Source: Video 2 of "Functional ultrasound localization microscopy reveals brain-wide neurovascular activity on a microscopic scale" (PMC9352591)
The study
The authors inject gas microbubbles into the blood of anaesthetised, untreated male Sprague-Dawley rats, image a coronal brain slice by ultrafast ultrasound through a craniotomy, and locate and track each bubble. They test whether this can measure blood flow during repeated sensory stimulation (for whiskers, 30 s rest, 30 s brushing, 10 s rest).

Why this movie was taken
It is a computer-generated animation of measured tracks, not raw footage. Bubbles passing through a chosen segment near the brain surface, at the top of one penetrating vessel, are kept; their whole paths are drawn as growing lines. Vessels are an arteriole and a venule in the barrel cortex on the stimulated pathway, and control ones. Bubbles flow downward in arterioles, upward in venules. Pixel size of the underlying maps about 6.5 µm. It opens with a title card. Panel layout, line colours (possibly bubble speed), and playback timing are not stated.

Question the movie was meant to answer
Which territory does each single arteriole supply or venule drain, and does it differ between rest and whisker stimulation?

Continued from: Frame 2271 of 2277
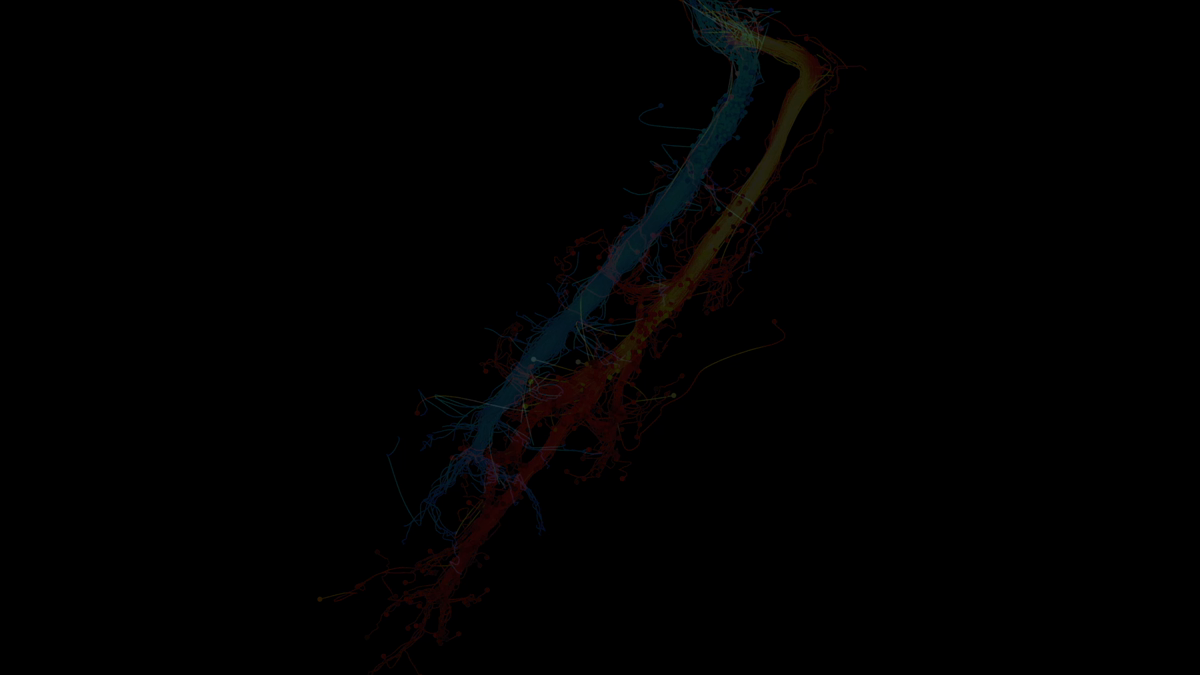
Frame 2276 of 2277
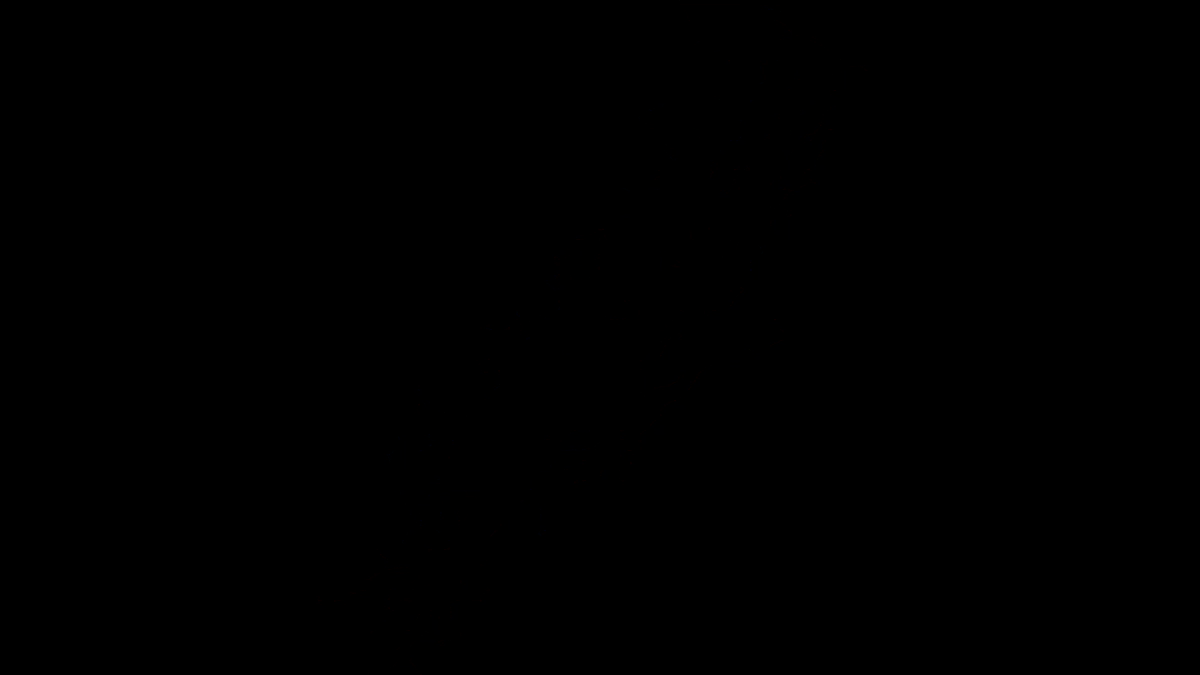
The arteriole and venule did not change: their last paths fade to black as the scene closes, so this is not a loss of perfusion and adds no evidence about the response to whisker brushing.

One earlier caution can be softened. I suggested that longer observation might explain the extra stimulated bubbles, but each cycle has 30 s of brushing against 40 s of rest, so observation time alone probably does not favour stimulation, unless the authors pooled unequal windows. That leaves raised inflow through existing arteriolar branches, probably from upstream dilation, as the likelier reason that both vessels' sampled territories grew. The movie still cannot show whether additional capillaries were perfused or the same ones were sampled more often.

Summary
Blood enters this strip of cortex through a penetrating arteriole, spreads through side branches and capillaries, and leaves through a neighbouring venule. At rest (frames 345-581), bubbles turn from the pial vessel into the arteriole, descend at about 20 mm/s and slow to about 10 mm/s as they near a fork 1.0-1.2 mm down. By frame 871 the stimulated arteriole shows the same trunk and deep limbs but more side paths, and areas follow at frames 931-951. The venule works in reverse: scattered bubbles converge on its trunk (frame 1336) and climb past the segment to the surface by frame 1621. Its upper trunk flow is faster during stimulation, about 13-20 against 8-9 mm/s by the speed key, and its tributaries are denser. Its areas appear at frame 1736. From frame 2211 supply and drainage are shown together, both in the stimulated state, with interlacing side branches.

From other work, active neurons and astrocytes dilate arterioles. Raised inflow through existing branches, passed on through the capillaries, probably explains both gains, although neither dilation nor neuronal activity is visible. Pooled tracks cannot show when the response begins or ends; the study's companion movie shows bubble flux in the same right barrel cortex climbing within a few seconds around the start of left-whisker brushing and falling back around its end.

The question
The movie answers partly. The arteriole supplies a narrow column around its trunk, from upper cortex to deep twigs about 2 mm down, measuring 0.25 mm² at rest and 0.32 mm² during stimulation (+28%; frames 871-1151). The venule beside it drains a shallower column, about 1.5-1.6 mm deep, 0.13 mm² at rest and 0.20 mm² during stimulation (+54%; frames 1621-2021). Both sampled territories therefore differ between states, mainly in small side branches.

These are projected areas of detected paths, and some drawn paths are doubtful links. A few resting twigs are absent during stimulation, so chance sampling matters too. The areas do not measure flow or establish capillary recruitment. I saw one vessel of each kind, no repeats and no control vessels, so specificity of the territory change to the whisker pathway is untested here. In the companion movie, flux on the opposite side of the brain stays nearly level during brushing, which supports specificity of the flow response only.

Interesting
1. The arteriole's resting territory is nearly twice the venule's and reaches deeper (frames 951, 1621, 2211). Several venules may share one arteriole's outflow, including venules outside the slice. However, many venous tracks begin inside the trunk (frame 1336), so slow tributaries may simply be missed. I am moderately sure of the mismatch in sampled area, less of its cause. Volumetric tracking or two-photon angiography of the same column could test it.

2. Two stimulated "arteriolar" bubbles climb the venule's trunk (frames 705-805). One reaches it in a leap at nearly the top speed, without the slow capillary stretch expected of a true crossing (below 2 mm/s in other work, PMC12799139), so it is probably two bubbles joined. The other winds across slowly near the segment and could be a real arteriole-capillary-venule transit; confidence is low. Stricter linking and shuffled-track controls would test both.

3. Stimulation adds arteriolar side paths at nearly every depth, with the largest drawn gains in the upper half, partly as infill between resting paths (frame 1151), whereas the venule's largest additions lie in its lower half (frame 2021). Inflow may rise throughout the column while its drainage is shared unevenly; confidence is low to moderate. Matching bubble numbers between states, repeating across vessels and imaging capillaries by depth would test for true recruitment.

